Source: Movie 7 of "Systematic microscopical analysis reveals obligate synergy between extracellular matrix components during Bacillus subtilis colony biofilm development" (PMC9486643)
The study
The authors use time-lapse confocal imaging to follow colony biofilms of B. subtilis NCIB 3610 and mutants lacking extracellular matrix components, and measure growth and movement of the biomass.

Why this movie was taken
It belongs to the set covering the earliest phase, from soon after founder cells are spotted on MSgg agar at 30 °C. The strain lacks bslA, which encodes a colony-coating hydrophobin-like matrix protein. About 20% of founding cells constitutively express GFP (bright, greyscale); the other 80% are the same mutant without GFP and appear dark, giving contrast. GFP intensity serves as a proxy for cell density. The 1 µl drop dries into a patch with a dense 'coffee ring' of cells at its rim. Single panel, 10x confocal z-stack, probably shown as a projection; one image every 10 min; printed clock 0h:30m to 10h:40m. Scale bar 100 µm.

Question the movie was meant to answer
How do bslA mutant cells grow and arrange themselves on the agar during the first hours after deposition?

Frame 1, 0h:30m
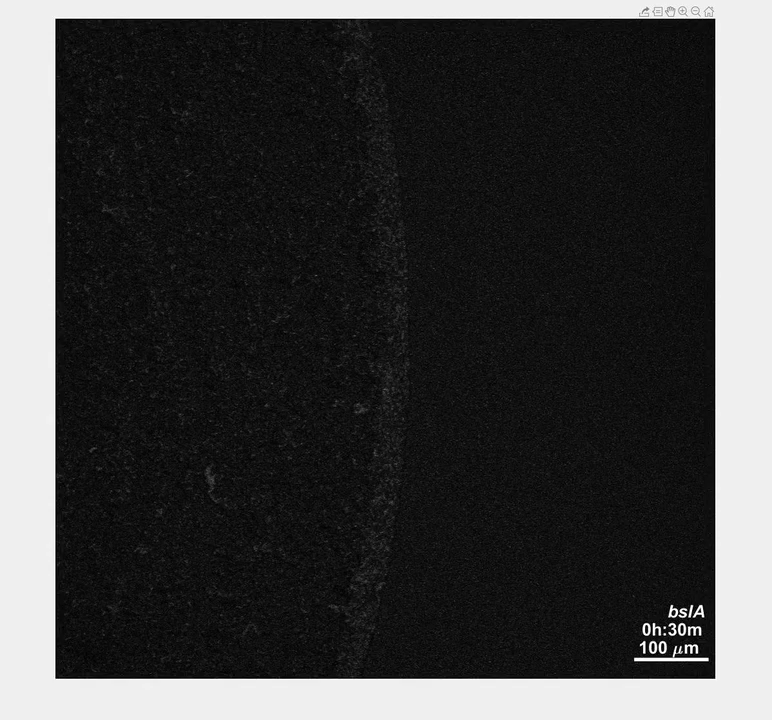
Founder cells of *B. subtilis* have just been stranded on agar and have not yet visibly begun to build a colony. As the drop dried, evaporation at its pinned edge would have carried rods outward. They now form a dense rim roughly 30-50 µm wide, enclosing a sparser interior of scattered cells and a few small clumps, with no detectable cells on the agar beyond. GFP is weak everywhere, as expected for a thin founding layer. Dark gaps inside the patch need not be empty, since about four in five founders carry no GFP.

In other work, growing *B. subtilis* in biofilms often switches from separate motile cells to non-motile chains, as SinR repression is relieved and cells secrete exopolysaccharide and TasA fibres. BslA assembles at the colony surface into an elastic, water-repellent film, and its expression generally follows that of the other matrix genes. These mutants cannot make that coat but should still make the other components.

The experiment therefore asks how growth, chain arrangement and spreading proceed without BslA. My guess is that the first hours depend mainly on division, cell-cell attachment and local density, with BslA mattering more later; a wild-type comparison would be needed to test that.

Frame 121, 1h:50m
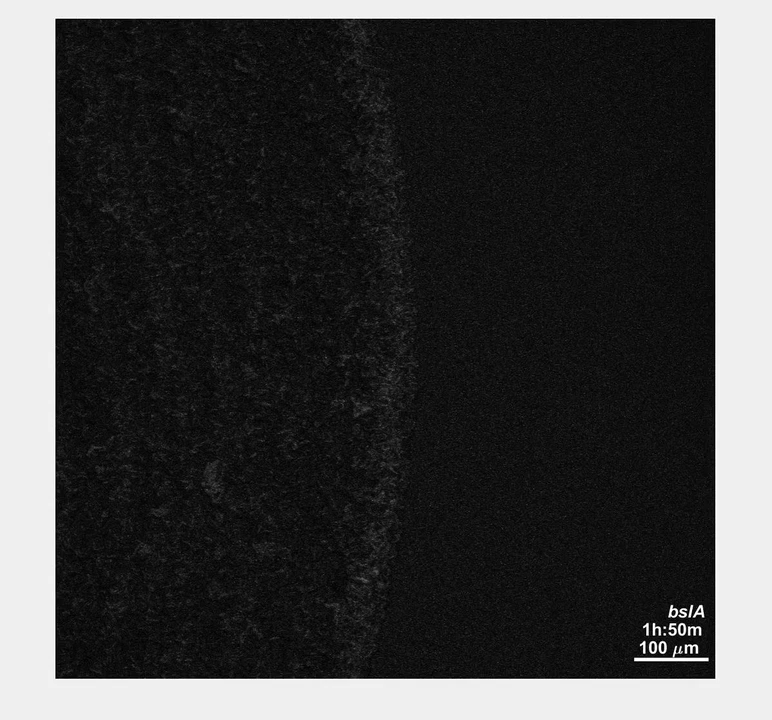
The founders have left lag and begun growing, apparently as chains rather than as separating cells. Short specks have lengthened into fine, often curved strands throughout the patch, and GFP has risen modestly. Most of this is clear only after about 1h10m, so the first half hour or so was probably spent adapting from liquid culture to agar.

The rim has expanded outward by only about 5 µm, and by 10 µm in a few places, and its smooth, drying-formed edge is now frayed by short strands pointing onto bare agar. Crowded rods elongating in the rim probably push one another toward the only free space. Active swimming or swarming is a poorer explanation, since interior clumps stay in place while enlarging and no cells appear beyond the edge.

Septa are not resolved, so a strand could be a chain of divided, unseparated cells or a few elongated rods end to end. Growth and early outward spread evidently do not require BslA; whether its loss alters their rate remains open.

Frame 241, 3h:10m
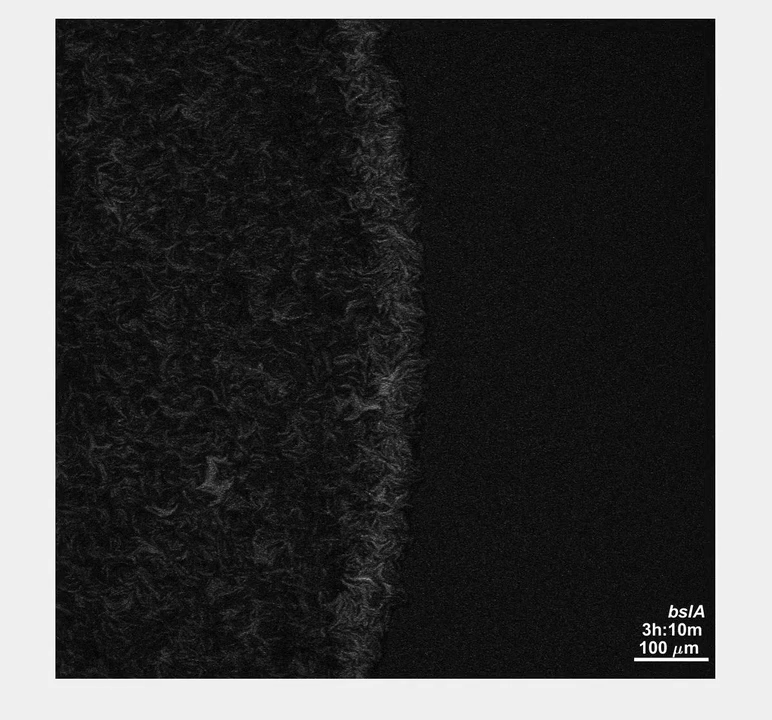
The mutant cells are now growing mainly by filling the founding patch, and their chains are bending and bundling as they run out of room. Strands that were short and fine at 1h50m have steadily lengthened and thickened into curved, wavy bundles, some folded back on themselves within the rim. A chain whose cells all elongate lengthens along its whole length. If neighbours and agar friction hold it, it probably buckles, and daughter cells that stay attached would lie side by side as a bundle of kin.

The large interior clump stays in place but changes from a rounded patch to a concave, pointed one. Its chains probably grow out at the corners while unlabelled neighbours press in between.

The rim remains the densest zone, but its GFP only doubles while that of the sparser interior nearly triples, and the front advances only about 10 µm in 80 min, unevenly. New biomass is therefore going largely into gaps, and perhaps upward, which a projection would hide. This bundling clearly does not need BslA.

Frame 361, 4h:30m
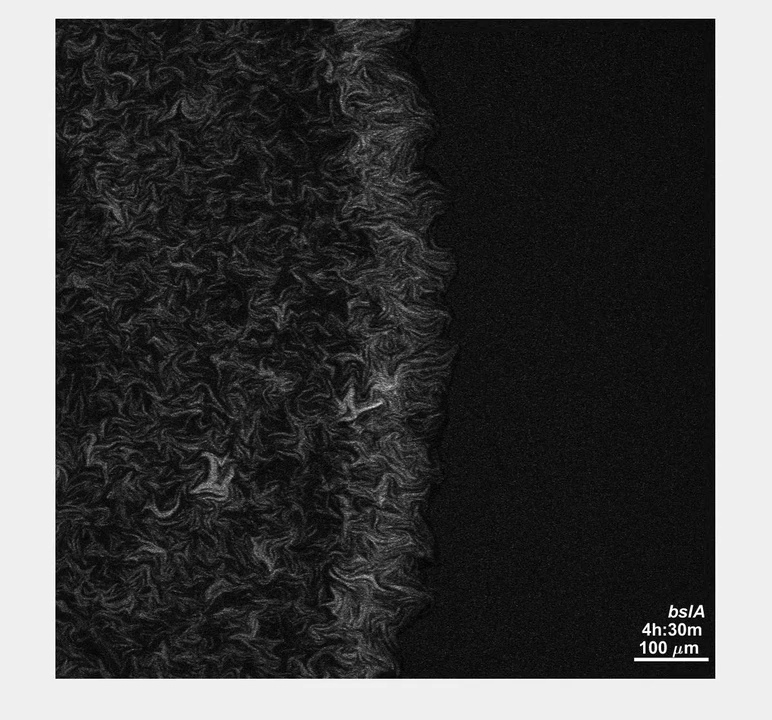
The mutant colony has shifted from mostly filling its founding patch to pushing steadily outward. Its front advances roughly 25-35 µm in 80 min, and a little over 40 µm at the foremost lobes, nearly three times the previous interval, gaining pace after the first 20-30 min. The rim's inner margin and the bright bundle beside it barely move, so the added width comes from the outer rim. Chains there probably keep elongating against packed neighbours behind them, and their growth is relieved onto free agar.

The edge has become lobed, with bundles fanning and looping toward it. This suggests that local groups of chains push out together, and argues further against individually motile cells.

In the interior, bundles brighten and fold into tighter bends and sharp points but stay in place, as expected if growth is hemmed in on all sides. The dark gaps between them are probably increasingly filled by unlabelled chains, giving a patchwork of kin. Some growth may also be going upward. All this proceeds without BslA.

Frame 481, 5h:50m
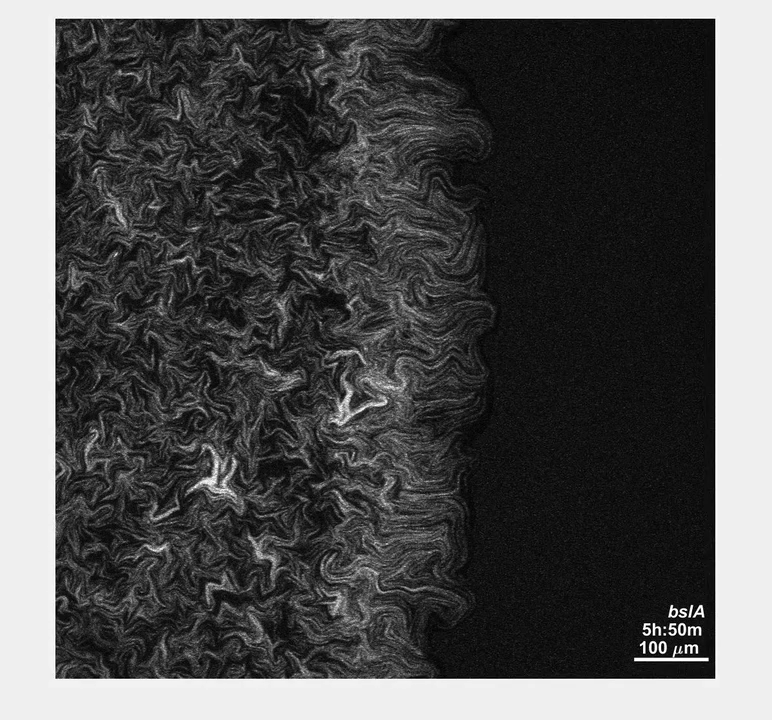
The mutant colony keeps spreading as a chain-built sheet, and the chains in its outer band are now being drawn into order. The front advances about 40-60 µm in 80 min, and nearly 80 µm at one lobe, at a fairly steady pace. The tangled strands of the rim have become long, roughly parallel wavy bundles running outward, which turn back in hairpin loops at the edge. Outward movement rises from almost nothing inside the old rim to about 30 µm per hour near the edge, and this gradient probably swings the chains into line, while resistance at the front bends them over. Continuous loops imply that sister cells stay attached, and the notches between lobes suggest neighbouring bundles push out at different rates.

Behind this band, confined bundles remain anchored but crumple into sharper zigzags. The brightest thicken and roughly double in GFP, as does the interior as a whole; because GFP is constitutive, this probably means cells filling gaps, packing together or buckling upward, though the projection cannot separate these. The gaps narrow, blurring the old inner rim. Chain alignment and looping thus do not require BslA.

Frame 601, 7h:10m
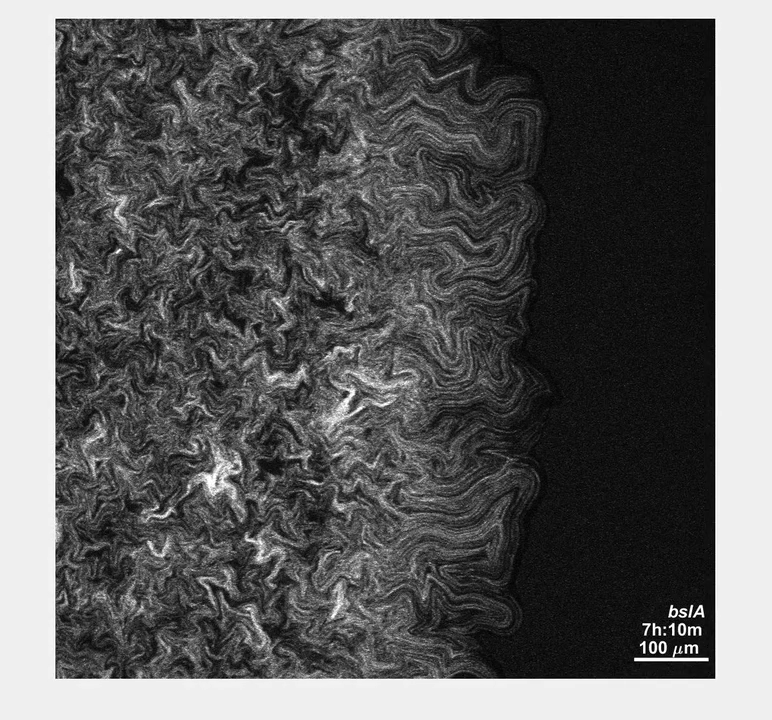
The mutant colony is still spreading outward while its older regions probably begin to stack into layers. The front advances steadily by about 50-95 µm in 80 min, mostly 65-80 µm, somewhat faster than before, perhaps because a wider band of growing chains now pushes on it.

In that outer band, fairly straight bundles fold into deep meanders, sharp kinks and nested hairpins whose outermost chains run along the lobe edges. The order gained earlier is partly lost: chains apparently lengthen faster than the front makes room, so they buckle in compression.

Around the old rim, bundles stay anchored but the gap in the bright triangular bundle narrows to a slit, and strands blur into a rising GFP haze while those near the edge stay crisp. Overlapping chains above and below one another would explain this, strengthening the case for upward growth. The persistent dark pockets are probably unlabelled kin groups. Folding and probable layering evidently proceed without BslA.

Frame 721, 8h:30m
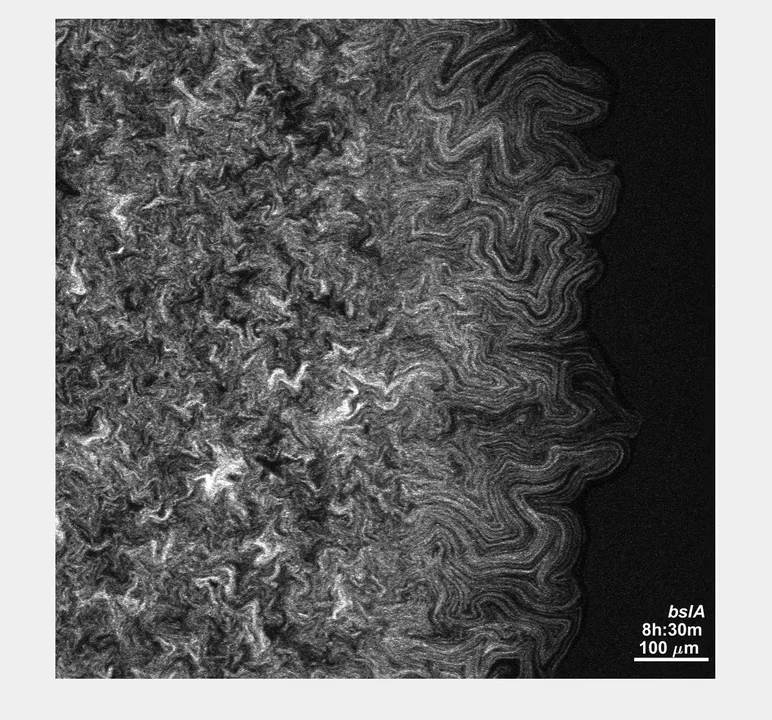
The mutant colony is spreading faster, while its older regions probably keep stacking behind the front. The edge advances about 75-100 µm in 80 min, and up to about 130 µm at its leading point, somewhat more in the second half, as a deeper band of growing chains probably contributes to the push. Crisp chains still track outward with their lobes. In the lower one, gently curved bundles collapse into a deep V-shaped fold, again suggesting that chains lengthen faster than space opens.

The fastest lobe is a dim one that becomes a pointed projection, carrying only a few labelled chains beside an elongating bright hairpin. It is probably rich in unlabelled kin, so GFP underrepresents biomass here. Its lead may reflect local chain arrangement or weaker resistance.

The founding patch, by contrast, is levelling off: its GFP rises only about 30%, against about 70% in the previous interval. Its bright bundles stay anchored and about as bright, but their strands blur into the brightening surroundings, and the blurred zone follows the front outward. Crowding or local nutrient shortage may be slowing growth there, though loss of light in thicker, layered biomass could also flatten GFP. The mutant therefore still sustains accelerating spread without BslA.

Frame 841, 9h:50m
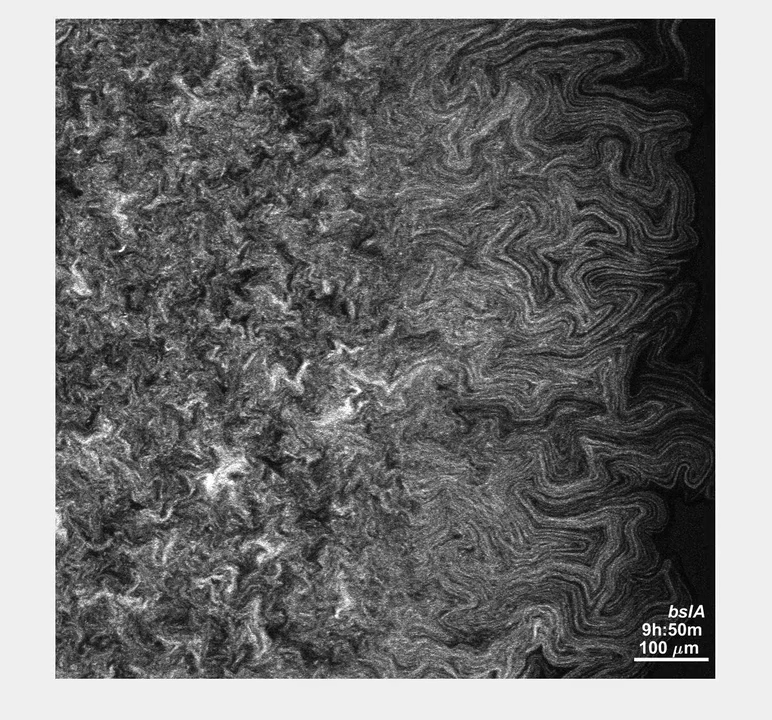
The mutant colony is still gaining speed, its front advancing about 100-130 µm in 80 min, and the chains behind the edge keep folding as they are carried outward. The leading hairpin shows the sequence: it first lengthens as a smooth finger, its tip then blunts, and by the end the tip bends back into a small, tight loop. Its chains probably go on elongating after the front resists them, so they buckle at the very edge. In the lower lobe, the V-shaped fold closes into nearly parallel strands, as if squeezed by growing neighbours.

Beside the finger, a dark pocket widens while labelled strands still border it outside. Unlabelled kin are probably multiplying there, though sparse cover is possible.

The founding patch has now almost stopped gaining GFP, and its anchored bundles change little. Chains just outside the old rim also move outward more slowly than in the previous interval, even as the front speeds up. The push therefore seems to come increasingly from chains nearer the edge, while the hazy zone follows them, consistent with continued layering. Neither sustained chain cohesion nor this faster spread needs BslA, but the movie cannot show whether wild type would differ.

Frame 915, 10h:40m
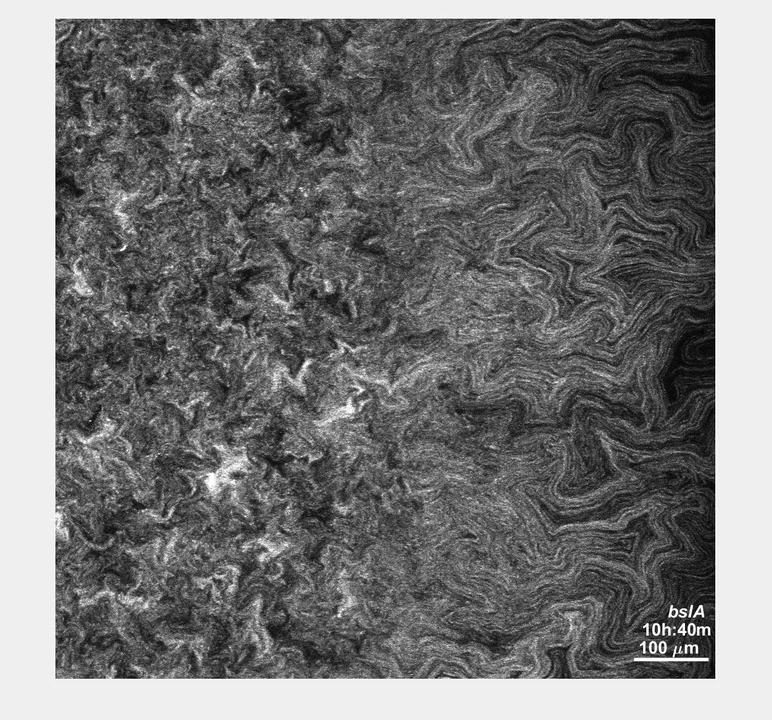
The mutant colony's front leaves the field almost entirely during this interval, most of it by about 10h00m, so its speed can no longer be followed, but the chains behind it show how the push is distributed. Inner bundles barely move, the folded bundle midway out shifts about 25-35 µm in 50 min, and chains near the edge shift about 50-60 µm. Displacement that builds up outward suggests that elongation within the band contributes to spread, not just growth at the tip. The build-up is about twice as steep in the outer half of the band as near the old rim, so younger, outer chains probably supply most of it.

Neighbouring lobes are also merging. The gap below the leading finger closes within about 30 min, leaving a narrow seam, and the smooth, rounded lobe beneath it buckles into a kinked edge. The dark pocket moves outward with its bordering chains and narrows; faint labelled chains lie along its outer side, so it could hold unlabelled kin or sparse cover.

The old interior hardly changes, while haze extends slightly outward, probably through further layering. Without BslA, cells thus form a cohesive, folded, spreading chain sheet for at least 10 hours; whether wild type differs is untested here.

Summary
Without BslA, *B. subtilis* builds its early colony from dividing cells that apparently stay joined, so growth lengthens chains that push, buckle and fold. At 0h30m, drying had left founders in a dense rim around a sparser interior. By 1h50m they had elongated into short strands, and by 3h10m these had become curved bundles filling gaps, while the front had moved only about 15-20 µm. The rim then supplied outward spread: by 5h50m the front was roughly 95 µm out, with aligned bundles looping back at a lobed edge. Its pace kept rising, from about 10 µm per 80 min early on to about 110 µm by 9h50m. Chains behind it folded into deep meanders by 8h30m, and most of the front had left the field by about 10h00m. Confined interior bundles stayed anchored, crumpled, then blurred into haze, probably as chains layered over one another. GFP doubled about every 70 min from 1h50m to about 5h, then nearly stopped rising over the founding patch after 8h30m while spread went on. Constitutive GFP follows biomass, not matrix production, so the matrix's part here remains unseen.

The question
The movie answers the descriptive question well, but only partly explains the mechanism. After about an hour of little visible growth, *bslA* mutant cells form cohesive chains, fill the founding patch (1h50m to 3h10m), then spread outward at an increasing rate (3h10m to 9h50m). They arrange themselves as anchored, crumpled bundles inside and long, folded, looping bundles in the outer band, shown best at 5h50m, 8h30m and 10h40m. Septa are unresolved, unlabelled cells are invisible, and the projection hides height, so chaining and layering are inferences. By itself the movie shows that BslA is dispensable for this organization, not whether its loss changes speed or pattern. In the set's wild-type movie, chains run straighter and the front advances about 46 and 77 µm over the two intervals from 3h10m in which the mutant's advances 27 and 49 µm, although GFP doubles about as fast. That hints at slower spread rather than slower growth, but it compares single movies with different founder rims. In other work, BslA was needed for late, sliding-like expansion of mature colonies (PMC5374384).

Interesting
1. Crisp chains give way to haze roughly 150-200 µm behind the front, and this boundary moves outward with it. It could mark where compressed chains escape into a second layer. I am moderately confident; scattering could contribute. Individual z-slices, or the height profile, would test it.

2. Spread accelerates while outward speed builds up across a band that widens from the old rim. Up to about 7h a widening growing zone could explain this. Later, chains near the old rim slow down and the steepest build-up, about 30% per hour, lies in the outer half of the band, so the inner part may be diverting growth upward or growing less. Chains growing at the earlier GFP rate would lengthen faster than this, leaving a surplus for folding. In wild-type sliding colonies, elastic chain bundles likewise fold into loops that push outward (PMC4403855). I am sure of the acceleration, less of the cause. Height profiles, or inhibiting growth only in the inner band, would test it.

3. Bright interior bundles keep their places from about 3h10m to 10h40m, while rim descendants travel hundreds of micrometres. Founder position may therefore decide which lineages colonize new ground. Anchoring is clear; the lineage consequence is probable. Two-colour founders with separately labelled rim and interior, tracked for days, would test it; an *eps tasA* mutant would show whether matrix does the anchoring.

